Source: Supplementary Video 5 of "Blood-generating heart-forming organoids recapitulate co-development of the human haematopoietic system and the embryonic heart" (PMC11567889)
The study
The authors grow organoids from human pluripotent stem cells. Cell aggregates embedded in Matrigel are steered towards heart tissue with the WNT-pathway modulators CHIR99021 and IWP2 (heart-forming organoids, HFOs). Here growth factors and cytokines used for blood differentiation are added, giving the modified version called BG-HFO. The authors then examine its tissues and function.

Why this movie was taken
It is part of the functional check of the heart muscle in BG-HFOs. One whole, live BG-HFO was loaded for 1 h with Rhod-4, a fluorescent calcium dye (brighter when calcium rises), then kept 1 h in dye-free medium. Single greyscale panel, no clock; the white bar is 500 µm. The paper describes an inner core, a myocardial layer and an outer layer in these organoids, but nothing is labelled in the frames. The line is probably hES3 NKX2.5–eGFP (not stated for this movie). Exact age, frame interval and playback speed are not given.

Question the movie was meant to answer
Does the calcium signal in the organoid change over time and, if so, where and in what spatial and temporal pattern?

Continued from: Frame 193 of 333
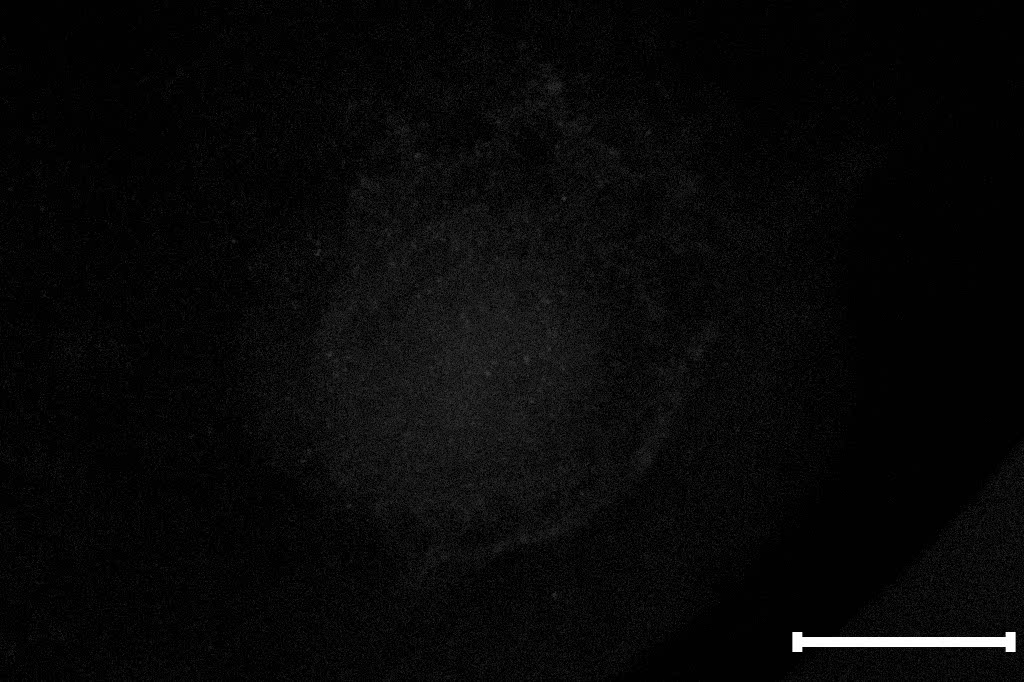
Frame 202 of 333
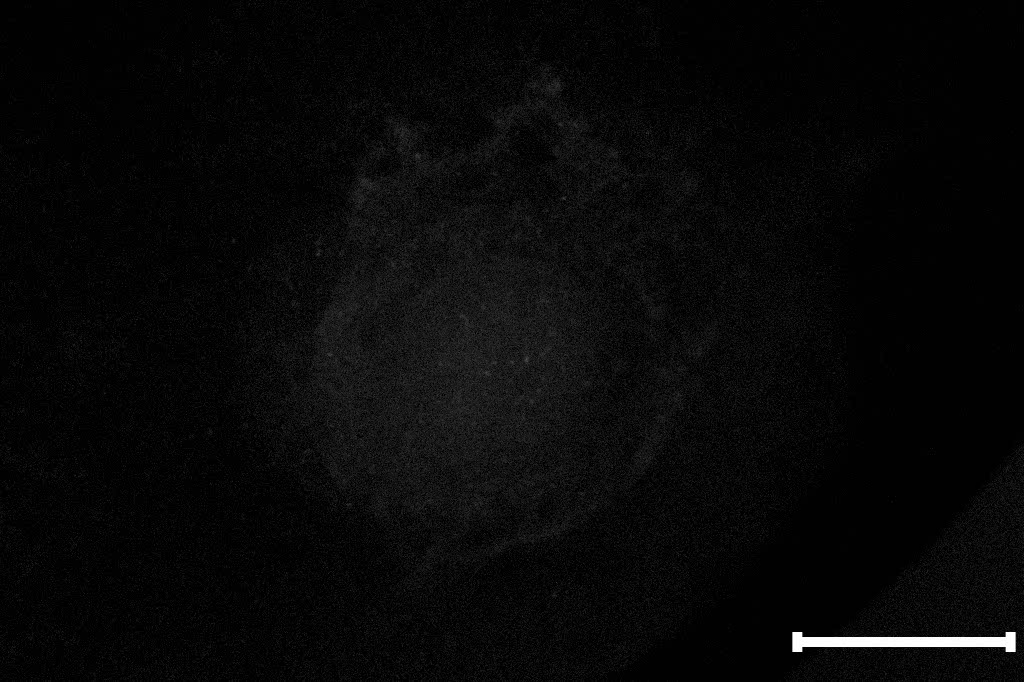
The wall starts its eighth transient, about 27 frames after the last, and this frame catches it before all the muscle has been recruited. Rhod-4 signal stays near its low through frames 193–201, with no convincing creep upward, then within one frame rises along the early side wall, less in its adjacent ragged-end flank and less again in the ragged tip. The opposite rim still holds little beyond its resting trace.

The same side has led every beat so far, so a stable early-firing region is more likely than an origin that shifts from beat to beat. The side wall is ahead of the flank, at two-thirds of its rise against about one-third, which places the visible start along that wall. Pacemaker-like cardiomyocytes probably lie in or near it and recruit the rest through gap junctions, although the first site could be out of focus.

Calcium stays flat and then jumps, as expected for regenerative, threshold-triggered release. The ragged tip has not yet moved, so release clearly precedes contraction. The core shows no comparable jump.

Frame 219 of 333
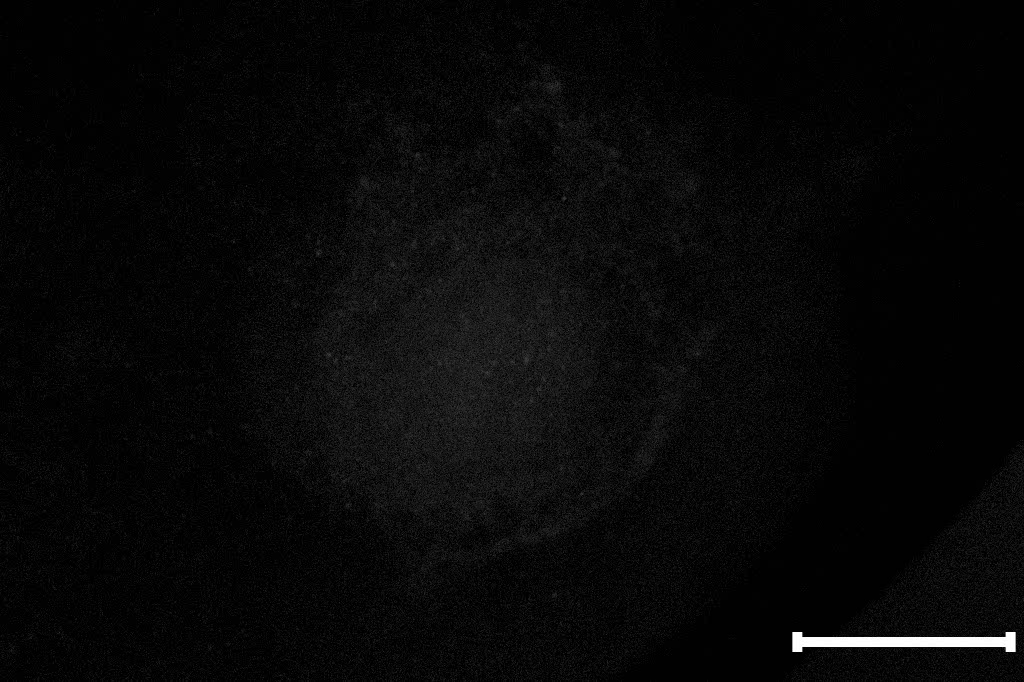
The eighth beat spreads to the rest of the muscle, the wall squeezes, and calcium then clears, so one transient shows both its early and late sides. The rim that held little beyond a resting trace at frame 202 has made nearly two-thirds of its rise one frame later and is among the brightest tissue by frame 205, together with the ragged tip and late flank. The early side wall has by then lost about a quarter of its rise. It is half cleared at about frame 208, and the late side less than a frame later.

The late side therefore runs much the same rise and fall about a frame behind, which favours delayed excitation, probably through gap junctions, over slower SERCA or exchanger activity. The rim's faint trace at frame 219 is little above its resting brightness.

Recruitment takes only a small part of the 26-frame cycle, so most of the muscle is active together. It contracts as a unit: the ragged tip moves in about 25 µm by frames 205–206, late flank and far rim move toward the core by roughly half as much, and all return over the next few frames. The core neither moves nor shows a comparable transient.

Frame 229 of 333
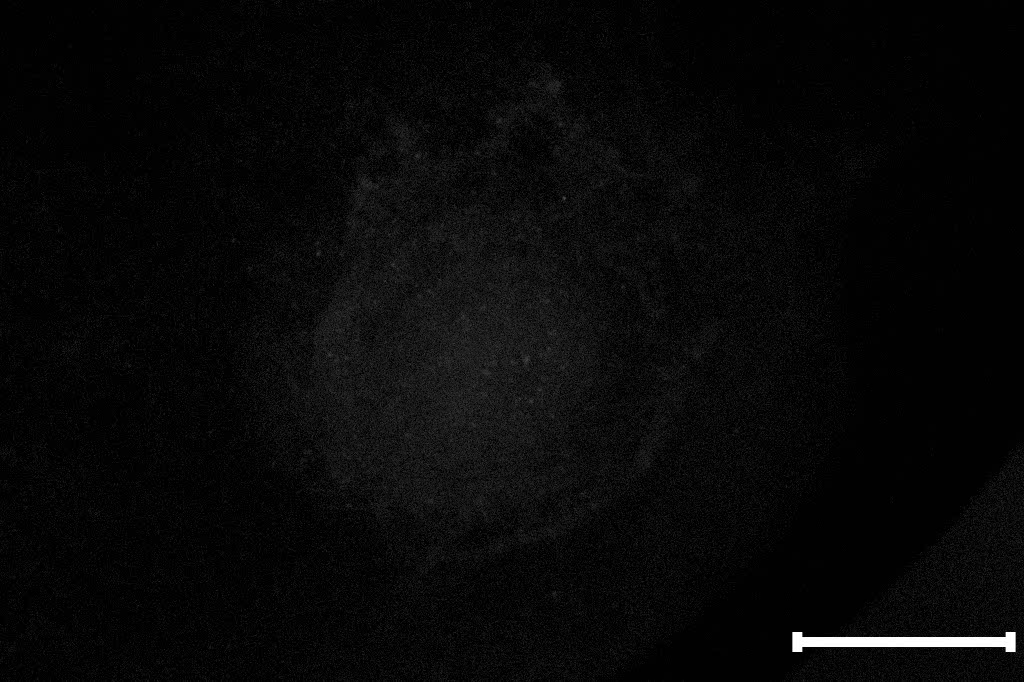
The wall starts its ninth transient, and the early side again leads. Rhod-4 signal stays near its low through frame 227, with at most a hint on the early side wall at frame 228. By frame 229 that wall has made half its rise and its adjoining ragged-end flank about a quarter, the ragged tip and late flank are just starting, and the far rim shows no increase. At frame 202 the tip had risen further, so this is an earlier stage of the same sequence. It fits pacemaker-like cardiomyocytes in or near the early side wall bringing in first the flank and then the rest through gap junctions.

The leading stretch is still several hundred micrometres long, so either it conducts within a frame or the true origin lies outside the focal plane. The upstroke comes about 27 frames after the last, keeping the rhythm to within a frame or so. Calcium shows no sustained creep before the rise, although a slow pacemaker depolarisation could escape this dye.

The ragged tip has not yet moved inward, so calcium release again precedes contraction. The core shows no comparable rise.

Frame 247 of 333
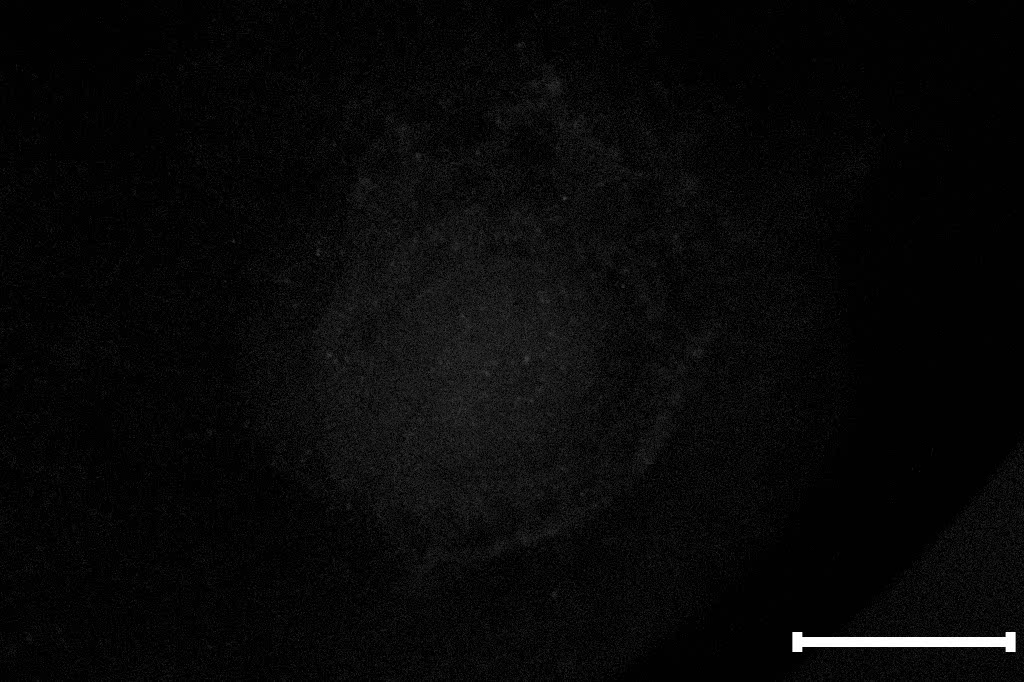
The ninth beat runs from the early side to the late side, contracts the wall and then clears, repeating the sequence of the eighth. The ragged tip, late flank and far rim, which had scarcely begun to rise at frame 229, are past half their rise one frame later and are the brightest tissue by frame 232. Excitation passes along both arms of the wall around the core, reaching the far side about one frame after the early side over more than a millimetre of muscle; without a frame interval this gives no conduction speed.

The early side does not fire again once the late side is active. It simply dims, as expected if muscle that has just fired is refractory and the two fronts die out where they meet instead of circling the wall. Refractoriness itself is inferred.

The ragged tip is drawn in about 25 µm at frame 233 and is nearly back by frame 239. Rhod-4 signal falls through frames 235–238, then drains slowly to a faint trace by frame 247. The core shows no comparable transient. The next upstroke is due near frame 255.

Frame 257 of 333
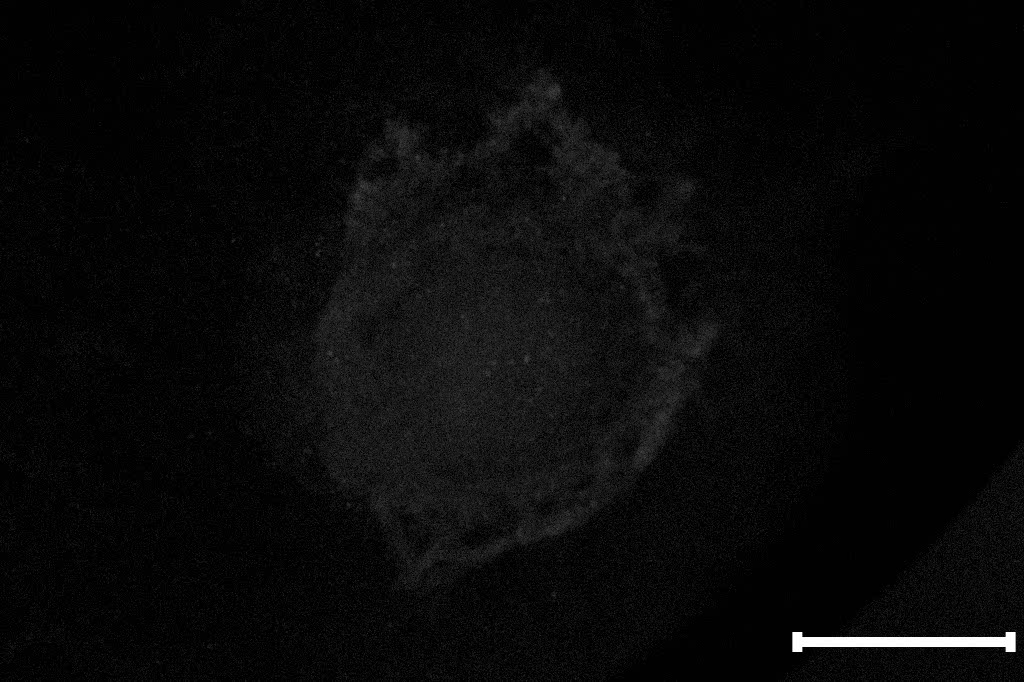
The wall completes its calcium-quiet phase and fires its tenth transient, again on schedule. Rhod-4 signal stays near its low through frame 254. At frame 255 the early side wall alone shows a small rise; at frame 256 it has made nearly three-quarters of its rise and its flank half, against about a third in the tip and late flank and a quarter in the far rim. By frame 257 the ragged end, both side walls and the far rim are all raised. Ten upstrokes, averaging about 26 frames apart, show no skipped or extra beat, as expected if one dominant group of pacemaker-like cardiomyocytes sets the rate for the whole muscle, although that group has not been identified.

The early side is about one frame ahead, as in the earlier beats, so this beat too supports an origin in or near it. Such rapid joining of the rest fits cells well coupled by gap junctions. The ragged tip is starting to be drawn inward by frame 257.

The core still shows no comparable jump, so rhythmic calcium cycling remains confined to the wall as far as this dye reveals.

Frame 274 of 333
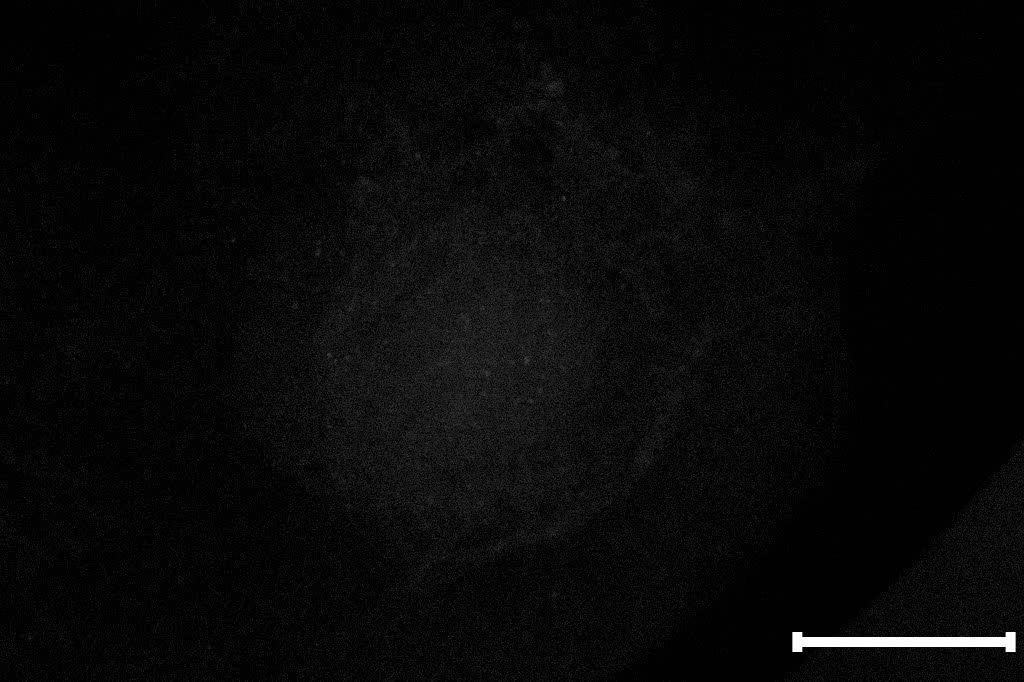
The wall carries its tenth beat across to the late side, contracts, and then relaxes to low calcium. Between frames 257 and 260 the early side wall loses a third of its rise, while the tip and late flank go on brightening to a peak near frame 259 and the rim peaks at about the same time. The peak order thus repeats the order of the upstrokes, early side first. That repeatability fits a fixed pacemaker-like region recruiting the rest through gap junctions, though the leading cells could still lie out of focus.

The ragged tip reaches its furthest inward position, about 25 µm, at frame 259 and is nearly back by frame 265.

Rhod-4 signal falls sharply across the whole wall by frames 263–265, then drains slowly to a faint trace by frame 274. The wall again dips below the core's steadier glow, so clearance, probably by SERCA and the exchanger, still finishes within one cycle, with no sign of calcium build-up. The next upstroke is due near frame 281.

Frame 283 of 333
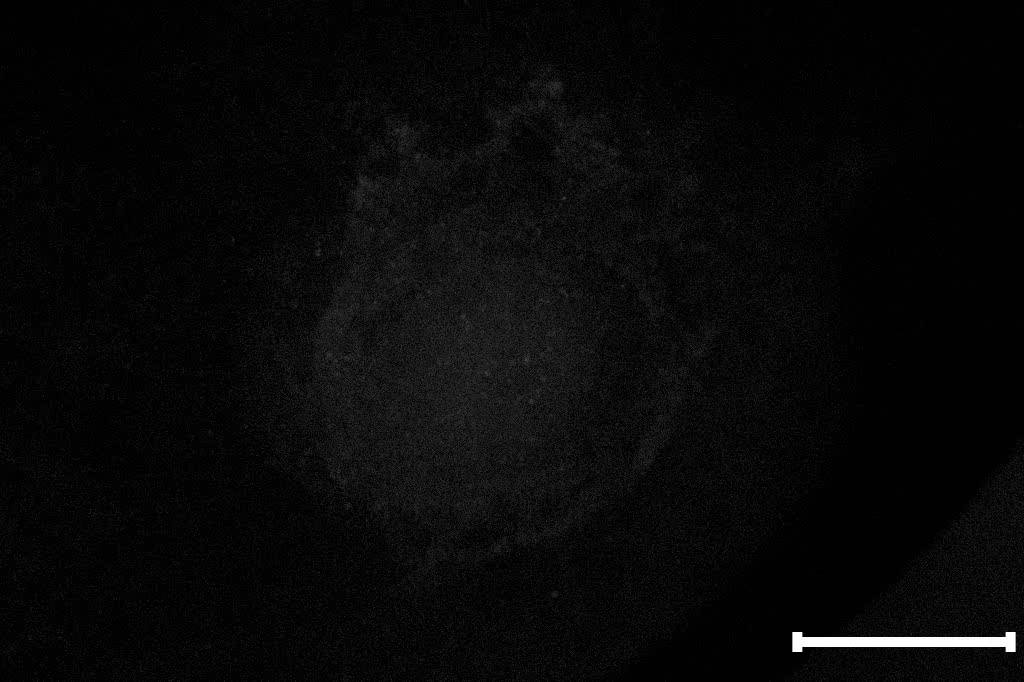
The wall fires its eleventh transient, about 27 frames after the tenth, and the early side leads again. Rhod-4 signal stays near its low through frame 281, with no creep beyond flicker. By frame 283 it has made three-fifths of its rise along the early side wall and two-fifths in its ragged-end flank, about a fifth in the tip and late flank, while the far rim shows little beyond its resting trace.

All eleven beats have shown the same side ahead. This view is close to frame 202 and a little later than frame 229, so the three fit as successive stages of one sequence: early side wall, then its flank, then tip and late flank, and presumably the rim. A fixed group of pacemaker-like cardiomyocytes in or near the early side, driving its neighbours through gap junctions, remains the simplest explanation, though the true origin could lie out of focus.

The last four intervals are all near 27 frames, a frame or two longer than before, a small drift that cannot be read as slowing yet. The ragged tip has not moved, so calcium again rises before the muscle shortens. The core shows no comparable rise.

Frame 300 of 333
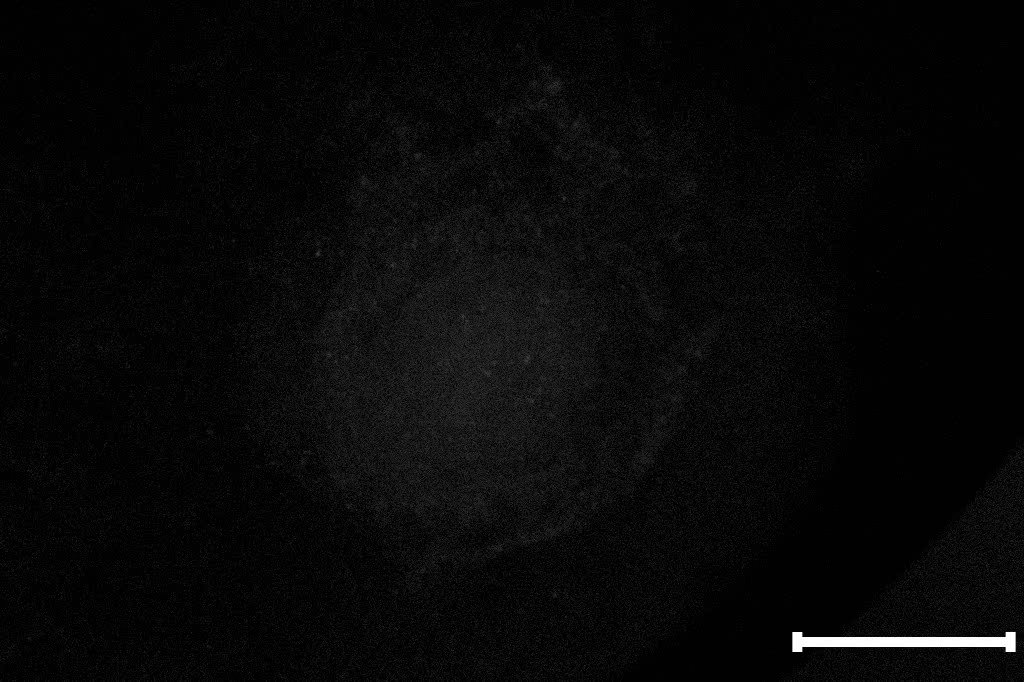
The eleventh beat reaches the late side, squeezes the wall and then clears, bearing out the order I could only presume at frame 283. The far rim, which then held little beyond its resting trace, has made about three-fifths of its rise at frame 284 and is among the brightest tissue by frame 286, together with the ragged tip and late flank. The early side wall peaked at frame 284 and is already dimming. The late side is recruited about one frame after the early side, as expected if gap junctions carry the impulse through a continuous muscle layer.

Contraction follows: the ragged tip is drawn about 25 µm toward the core by frames 286–287, and the far rim moves inward by about 11 µm, while the core stays still. Both are nearly back by frame 291.

By frame 289 calcium is falling throughout the wall, a little further on the early side than in the tip and late flank. Most of the signal is gone by frame 294, leaving a faint trace at frame 300, so removal, probably by SERCA and the exchanger, still finishes well before the next upstroke, due near frame 309. The core shows no comparable transient.

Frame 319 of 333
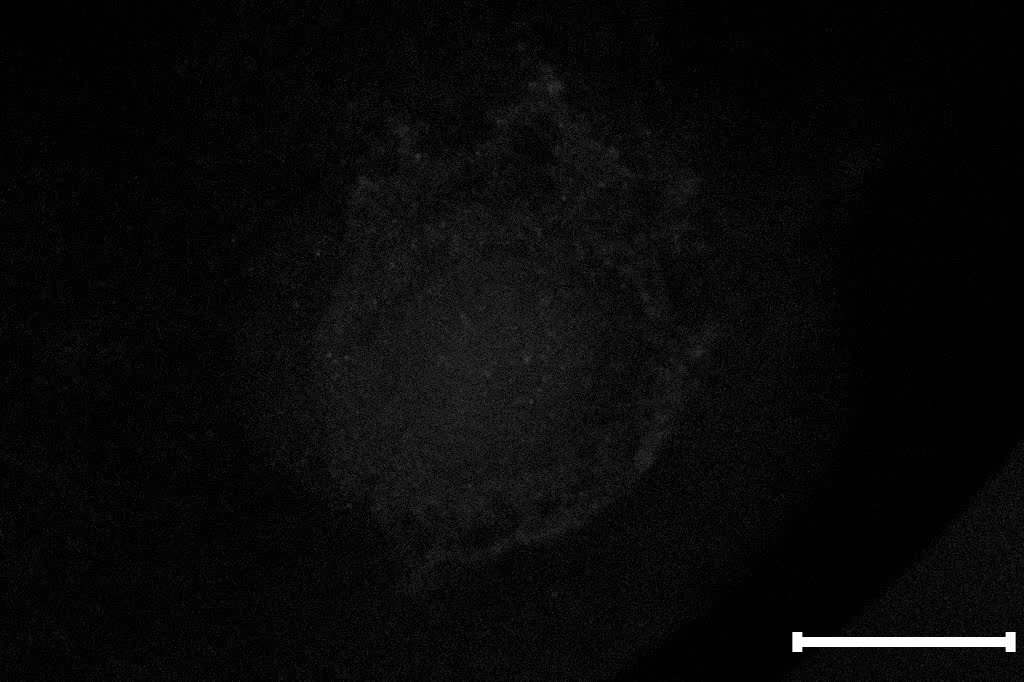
The muscle wall fires its twelfth transient, recruits its tissue from the early side to the late side, and contracts. Rhod-4 signal is at its low through frame 306, and by frame 308 only the early side wall has begun to rise. By frame 309 that wall has made over two-thirds of its rise and its ragged-end flank half, the tip and late flank just under a third, and the far rim a fifth. The late regions peak at about frame 312, then the whole wall falls through frame 316 to a residue of about a quarter at frame 319.

The same side has now led twelve beats, at an interval still near 26 frames. A fixed pacemaker-like region driving one coupled muscle layer explains this better than shifting ectopic sites, and better than an impulse circling the wall, which should spread activation over most of the cycle rather than about one frame. Gap junctions are the probable link, though no blocker was used here to test that, and the first cells may lie out of focus.

The ragged tip is drawn in about 25 µm at frame 312 and is nearly back by frame 318. The core again shows no comparable transient.

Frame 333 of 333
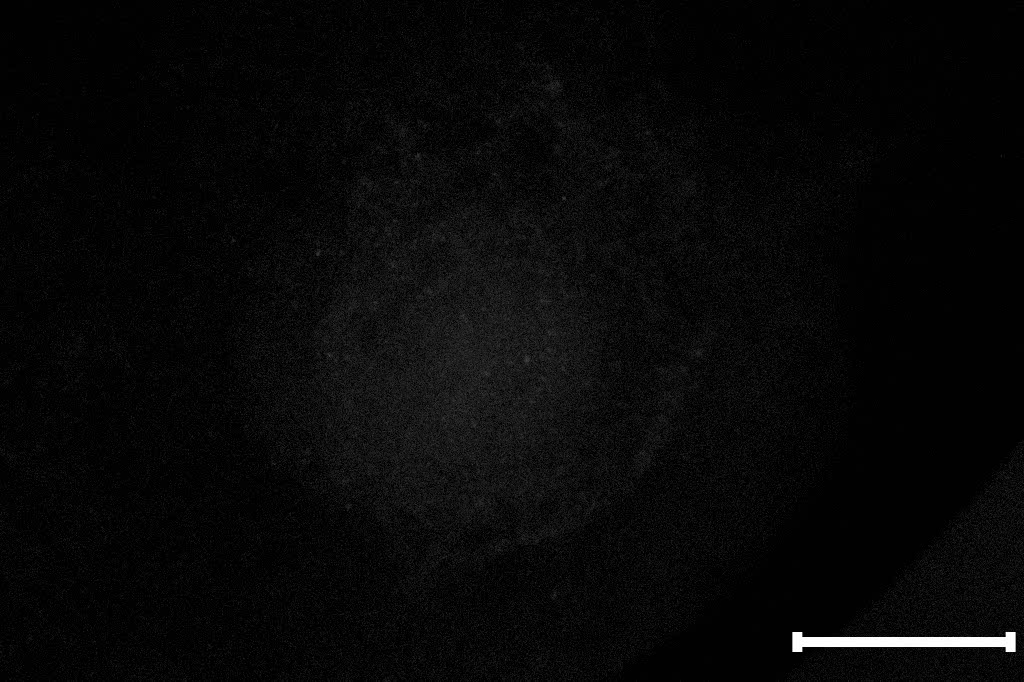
The muscle wall spends the last frames finishing its twelfth recovery, and the recording stops just before another beat is due, near frame 335. Rhod-4 signal in the ragged end, late flank and far rim drains slowly from frame 319 and sinks to its resting trace by frame 333, with no early upstroke, while the ragged tip lies back at its resting place. This slow tail again fits SERCA and the sodium–calcium exchanger working near resting calcium, and cells this quiet should be ready to be excited again.

Taken together, twelve transients about 26 frames apart, with no skipped beat, each start on the same side of the wall, reach the far side about one frame later and are followed by an inward squeeze. A pacemaker-like region driving gap-junction-coupled cardiomyocytes remains the best explanation, but voltage, junctions and cell identity were not tested here. The core's glow changes by only about 5% with each beat, which stray light from the muscle could explain, although deep or poorly loaded cells could be missed. Beat rate and conduction speed cannot be given without a frame interval.

